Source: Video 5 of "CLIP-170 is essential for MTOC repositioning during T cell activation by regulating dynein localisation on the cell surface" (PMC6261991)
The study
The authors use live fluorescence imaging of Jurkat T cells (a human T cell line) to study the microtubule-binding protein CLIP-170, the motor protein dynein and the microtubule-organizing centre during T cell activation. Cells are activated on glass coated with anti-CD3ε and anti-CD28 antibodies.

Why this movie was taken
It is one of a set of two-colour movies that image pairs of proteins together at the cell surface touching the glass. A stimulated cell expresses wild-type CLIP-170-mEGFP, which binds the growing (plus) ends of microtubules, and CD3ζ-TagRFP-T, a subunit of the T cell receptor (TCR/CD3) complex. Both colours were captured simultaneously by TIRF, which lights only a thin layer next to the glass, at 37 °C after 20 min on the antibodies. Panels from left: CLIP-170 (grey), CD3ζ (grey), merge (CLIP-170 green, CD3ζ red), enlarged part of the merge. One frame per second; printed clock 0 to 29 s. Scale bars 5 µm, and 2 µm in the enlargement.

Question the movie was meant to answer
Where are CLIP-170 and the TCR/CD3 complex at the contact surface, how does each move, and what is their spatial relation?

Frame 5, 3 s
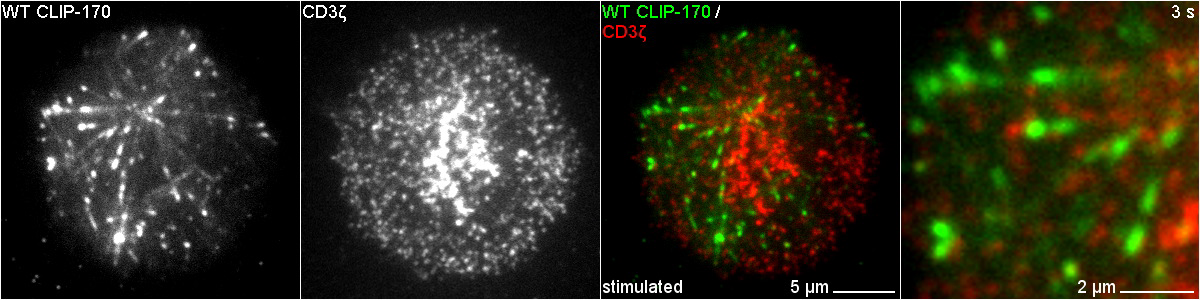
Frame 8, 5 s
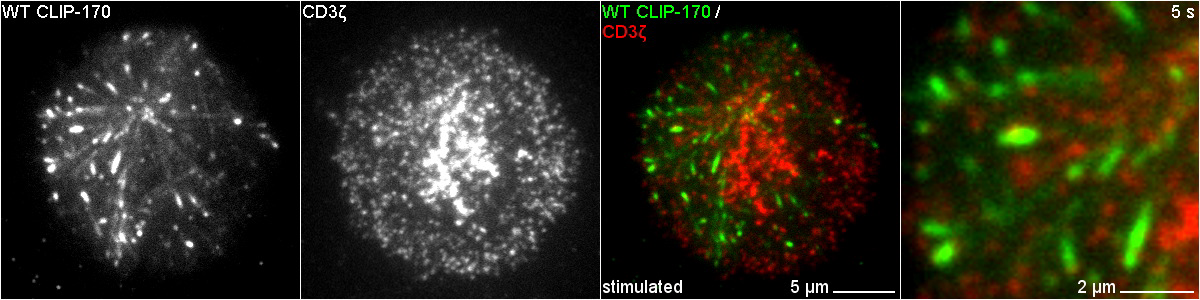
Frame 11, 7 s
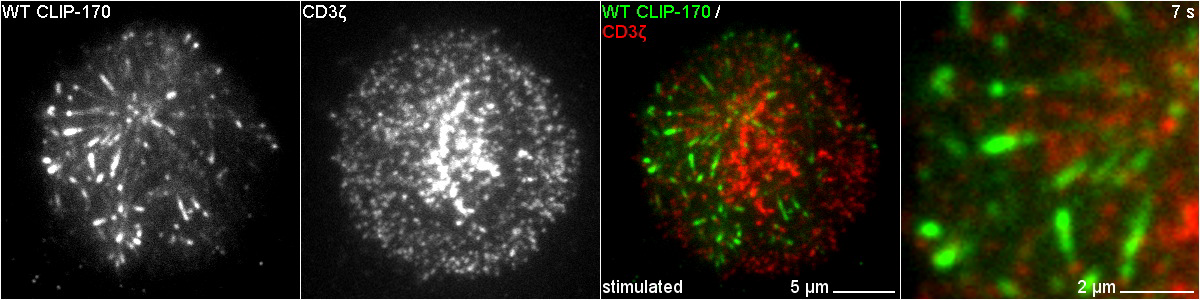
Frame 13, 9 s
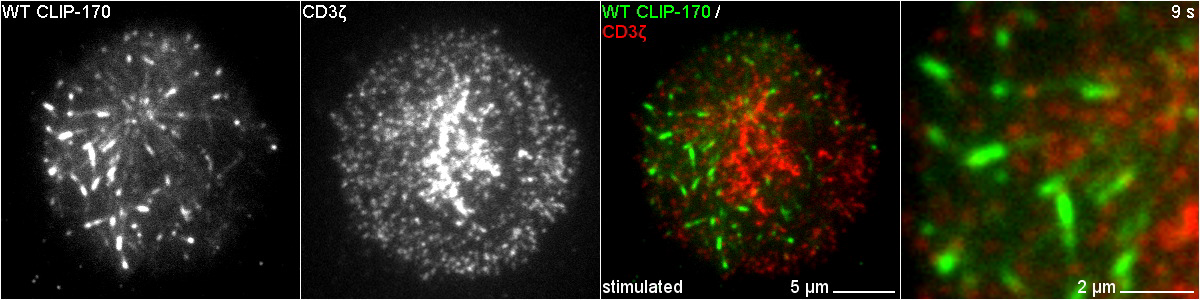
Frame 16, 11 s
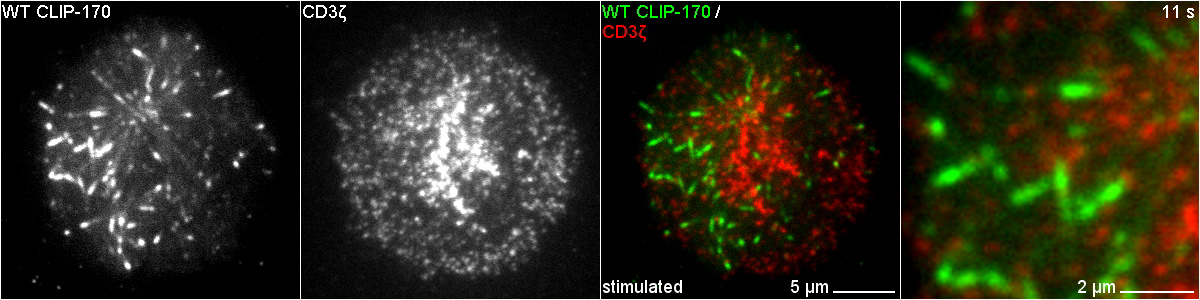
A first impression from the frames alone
A transient CD3ζ structure forms within seconds, holds for about 14 s and disperses; it may be an internal receptor carrier. Seen: a diffuse CD3ζ blob brightens at 3 to 5 s next to the receptor spot that the first plus end crosses. A streak then links it toward the organizing centre, and by 7 s most of the signal is a broad patch roughly 1 µm nearer the centre (by-eye estimate). Only weak signal stays at the blob's first site. The patch persists to about 21 s and is gone by about 25 to 26 s, while compact neighbouring clusters hold their places. The earlier notes began with the streak; the preceding blob suggests one object that relocated, not a purely local accumulation. Inference: a tubule or vesicle group carrying CD3ζ moved inward just under the membrane at a motor-like speed, then left the TIRF layer. Established: T cells have a recycling CD3 pool that moves along microtubules. A fold of membrane coming closer to the glass would look similar.

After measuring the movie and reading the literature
A receptor-filled structure visits the T cell's contact surface
In one activated T cell, one large, shape-changing patch of T cell receptor label appeared, shifted about 1 µm inward in 2-3 seconds, lingered about 15 seconds and vanished; it is probably an internal membrane carrying receptor, but no membrane marker was used to prove that.

What is not tested comes first. There is no membrane dye, endosome marker, surface-only label or motor inhibition, and there is one event in one cell. An internal carrier is therefore an inference, and its cause is open.

What is seen is solid. In the CD3ζ channel a diffuse blob brightens at 4-5 s, a thin streak links it inward, and by 7 s the signal is a broad patch about 1 µm further in. It stays to about 22 s and is gone by 25 s. Red at the inner site rises 2.6-fold. Among 254 transient peaks in the cell this ranks first, by two-fold, and it is the only one of the top ten that looks like a moving diffuse patch. Duplicated frames, bleaching and bleed-through do not explain it.

Inward displacement survives all eight threshold and smoothing settings. The exit is weaker: the fading signal lies 0.3-0.4 µm further out at 24 s, but that is one frame. Signal is not conserved: it triples on appearance, as expected for entry into the lit layer, then varies by about 30 %.

Was the surface simply nearer the glass? Green background at the site stayed flat, and a synthetic 20 % rise would have been visible. A clean natural positive control was not found. A fold or invagination still joined to the surface is not excluded.

I favour a tubulo-vesicular carrier of CD3ζ at about 65 %. Movie 6 has three fast elongated CD3ζ structures but no such patch, 0 of 1. Fig. S4c shows an internal CD3ζ pool. Against it, the hook seen at 18-19 s does not follow a microtubule better than chance (p = 0.19), pattern lability is only mildly unusual, and PMC6763463 considers T cells unfavourable to endocytic tubules.

The source paper does not report it. Fig. 4h scores CD3ζ clusters in this pair as immobile and Fig. 4e is from before the event. The general behaviour is known: PMC4838898, in nearly the same assay, reports CD3ζ vesicles entering and leaving the TIRF plane and moving toward the centrosome. PMC5913236 and PMC6912536 describe a mobile TCRζ network and TCRζ tubules. What remains new is one large, dwelling, shape-changing example. A membrane dye with a Rab11 or flotillin marker would decide between carrier and fold.

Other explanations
1. Fold, or tubular invagination still joined to the surface (kind in PMC6912536): about 18 %. For: adds receptor membrane without cytosol, so flat green does not exclude it; TCRζ tubules joined to the membrane are known. Against: a broad moving patch is not the tubule shape described. Needs a membrane dye.
2. Independent clusters blinking or surface receptor gathering: about 10 %. For: the inner end of the streak is a pre-existing spot; signal is not conserved; only 1 s sampling. Against: steady shift of position over four frames in all 8 settings and joint loss.
3. Surface membrane approaching the glass: about 5 %. For: would be broad and diffuse. Against: green stays flat where 1.2x would show. Caveat: elsewhere green background varies by 1.5x or more in 311 of 460 patches, mostly unseparated from comets and near-zero floors, so there is no clean natural positive control.
4. Artefact: about 2 %. Duplicates identified, neighbours hold still, low bleed-through, no saturation.

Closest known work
PMC4838898 (opened), the nearest: Jurkat, CD3ζ-mCherry, anti-CD3/CD28 glass, TIRF at 100 ms; CD3ζ vesicles enter and leave the TIRF plane, some moving toward the centrosome, probably along microtubules. Same: cell, label, assay, entry, inward motion, exit. Left over: one large (about 2-3 µm2), shape-changing structure that dwells about 15 s.
PMC6763463 (opened): TIRF of TCRζ-GFP vesicles fusing with the membrane, with Rab11a; fusion events, not a dwelling patch; disfavours endocytic tubules in T cells.
PMC5913236 (opened): mobile, long-lived flotillin network carrying TCRζ; plausible identity, no such event in the passages read.
PMC6912536 (opened): TCRζ in tubular invaginations joined to the surface, with Cdc42-Q61L; supports rival 1.
PMC6616304, PMC6255827, PMC5964120: abstracts only.

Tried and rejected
Hook following a recently grown microtubule: p = 0.19, not claimed. Comet delivery: no comet at the patch when it forms. Reversal on exit: downgraded after the threshold test. Signal conservation: failed at appearance. Natural positive control for green background: inconclusive, since comets and near-zero floors dominate; replaced by a synthetic one. Organizing-centre direction: two estimates disagree. Lability at 6 s lag: not distinctive. Repeat of the patch in Movie 6: not found, 0 of 10 top transients.

